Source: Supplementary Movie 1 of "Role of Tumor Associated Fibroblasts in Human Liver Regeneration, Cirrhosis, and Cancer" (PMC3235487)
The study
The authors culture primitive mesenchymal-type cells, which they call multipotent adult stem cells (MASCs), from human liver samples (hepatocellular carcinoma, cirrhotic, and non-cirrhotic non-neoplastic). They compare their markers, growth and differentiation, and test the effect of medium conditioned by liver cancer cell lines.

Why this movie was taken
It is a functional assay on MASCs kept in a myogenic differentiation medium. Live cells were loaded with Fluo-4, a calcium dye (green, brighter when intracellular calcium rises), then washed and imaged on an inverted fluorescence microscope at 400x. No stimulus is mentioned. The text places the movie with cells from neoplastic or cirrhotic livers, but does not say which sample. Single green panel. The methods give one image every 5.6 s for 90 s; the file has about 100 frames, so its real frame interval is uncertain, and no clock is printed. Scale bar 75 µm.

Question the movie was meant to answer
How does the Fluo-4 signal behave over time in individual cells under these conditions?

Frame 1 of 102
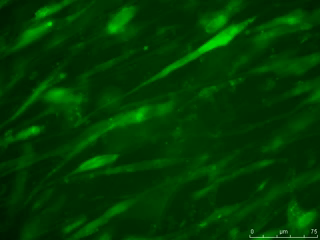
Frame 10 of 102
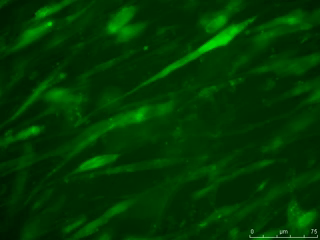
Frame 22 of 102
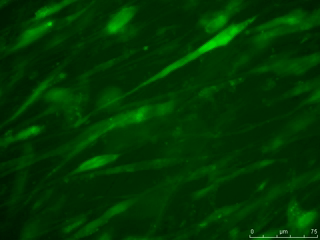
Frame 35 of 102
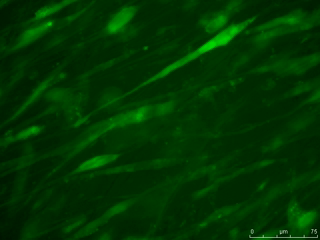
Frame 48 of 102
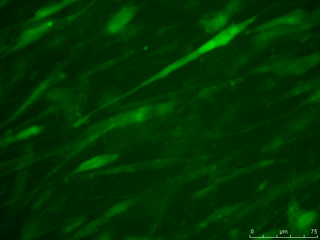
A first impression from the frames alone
A slow, lasting signal gain moves outward along one thin process while the cell body stays flat. Frames: at frame 1 the process fades out near the rounded cell and its foot is only faint. The stretch nearest the body is clearer by about frame 10, the stretch at the rounded cell by 16 to 22, and the far end by about 35 to 40. The gain then lasts to the end. The notes record a raw rise of about 4% at the far end while the field dims, so loss of haze alone cannot explain it. Inference from the scale bar: the gain covers roughly 60 to 70 µm in about 25 to 30 frames, or 2 to 3 µm per frame. That is several times slower than the thick cell's wave (about 9 µm per frame), and unlike the other events it does not recover. It could be sustained local calcium entry advancing along the process, redistribution of dye or cytoplasm into it, or focus drift. A process acting as a calcium compartment separate from its body would be notable.

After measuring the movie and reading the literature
Far tip of one cell process slowly brightens
In one culture of liver-derived cells loaded with a calcium dye, the far tip of one thin cell process slowly and lastingly brightened while the cell body did not, but travel along the process and a calcium cause are both unproven.

The claim has two untestable or failed parts. Whether the gain is calcium cannot be tested from one Fluo-4 channel, and outward travel was tested and is not supported. What survives is one brightening foot, in one movie.

The first reader saw a gain creep along the thin process of a spindle cell, from near its body to a foot-like end, over frames 6 to 41, with the body flat.

The foot. The body barely changes while the field dims by about 13% by frame 40. At the foot, raw signal climbs from about 75 to 92 between frames 4 and 50, as both flanks darken. Its cross-section does not narrow, which argues against focus drift. Of 293 control fibre pieces, one gains comparably, and it lies beside the foot. Of 130 other ridge ends, none rises more than 5% raw, although five gain contrast, four of them away from the foot. The size of the gain is less certain: it runs from 1.6-fold to over 5-fold depending on which flank is subtracted, because a neighbour is fading on one side.

The travel. Near the body the gain is mostly over by frame 14 and is largest when the video refreshes whole blocks. At mid-shaft it coincides with a flash of the rounded cell it crosses. Just before the foot the raw signal is nearly flat. The last 20 pixels rise together. Re-encoding a movie of unchanging detail also makes the shaft appear to strengthen, though such encodings harm control fibres more than this movie does. About half of the foot's raw gain falls on one frame in four, so the video shapes its timing too. In favour of travel, half-gain frames counted from frame 1 do increase outward, and net of flanks even the gap gains 1.4 to 1.7-fold. A slow front is possible but not shown.

Cause, untested. Local calcium, thickening, dye shift or a small movement all fit; the ridge centre shifts by under a pixel just before the foot. Ownership of the foot is uncertain where cells overlap.

The source text names spontaneous calcium transients, and none of its six figures shows calcium data. Protrusion calcium set apart from the body is known in fibroblast lamellipodia, and process signals without the soma in oligodendrocyte precursors. If calcium, this is one unreplicated example of a known kind, of modest interest.

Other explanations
1. One continuous outward calcium or dye front (the reader's reading), about 15%. For: ordered half-gain frames from f1. Against: no clear order after f14; raw-flat S136-143; last 20 px together; mid-shaft confounded.
2. Codec refinement alone, about 10% for the whole effect; a likely contributor to the f1-14 shaft gain and to timing everywhere. For: a synthetic movie with fixed detail, re-encoded with x264 at 60-150 kb/s, starts S60-143 at 0.19-0.84 of late contrast (real 0.52-0.88); 44-56% of raw foot gain falls on one frame in four. Against: those encodings also cut control ridges to a median of 0.47-0.56, while real controls start at 1.15; none held S149-155 as low as the real 0.28, 0.45, 0.55, 0.76 at f1, 14, 22, 30. The original codec and bitrate are unknown.
3. Focus drift alone, about 5%. For: S136-143 narrows at constant area; bead width falls 3.5 to 3.2 px after f35. Against: bead width is steady while most of the foot gain occurs; foot area rises without narrowing; other ends do not brighten.
4. Local thickening, dye redistribution or movement of the foot into focus: inside the best explanation, not excluded. For: centre shifts.
5. Loss of overlying haze only, under 5%: raw light rises at the foot. Haze loss does inflate the fold estimates.

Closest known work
Nearest opened, passages read: PMC11974816 (preprint). Fibroblast lamellipodia take in calcium through TRPV4; blocking it lowers lamellipodial calcium without disturbing the cell body, using a reference dye. Same: protrusion calcium regulated apart from the body. Differs: lamellipodia, ratio-controlled, not a slow lasting rise at the foot of a long process.
PMC3653915 (opened): spontaneous whole-cell calcium oscillations in rat myofibroblasts; its discussion cites local entry at stress-fibre ends and cell junctions. Differs: measured over whole cells, recurrent.
PMC10709653 (opened): oligodendrocyte precursors, calcium mostly in process microdomains with rare signals in the soma, events about 1.3 s long. Same: process without soma. Differs: brief, in vivo, another cell type.
PMC8095186 (opened): store-operated entry components located in leading-edge protrusions of human arterial muscle cells; the calcium traces seen are single-cell.
PMC5343932 (opened): telocyte review; no matching signal in the passages read.
Not opened: PMC4632942, PMC5146291, PMC8533133 and PMC5397732.
Left as new: one unreplicated slow foot brightening in a liver stromal culture, cause untested.

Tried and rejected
Registration; kymographs; cross-section fits against focus drift; block-refresh maps; 293 control ridge pieces; longitudinal profile and lateral centre; re-encoding of a static-detail movie; four separate flanks, refresh-phase pacing and 130 other ridge ends. Wave-versus-diffusion fit not attempted: arrival times are set by video refresh and the neighbour's flash. Speed per second cannot be given, as the frame interval is unknown. Reference dye, z-stack and FRAP cannot be run on this file.

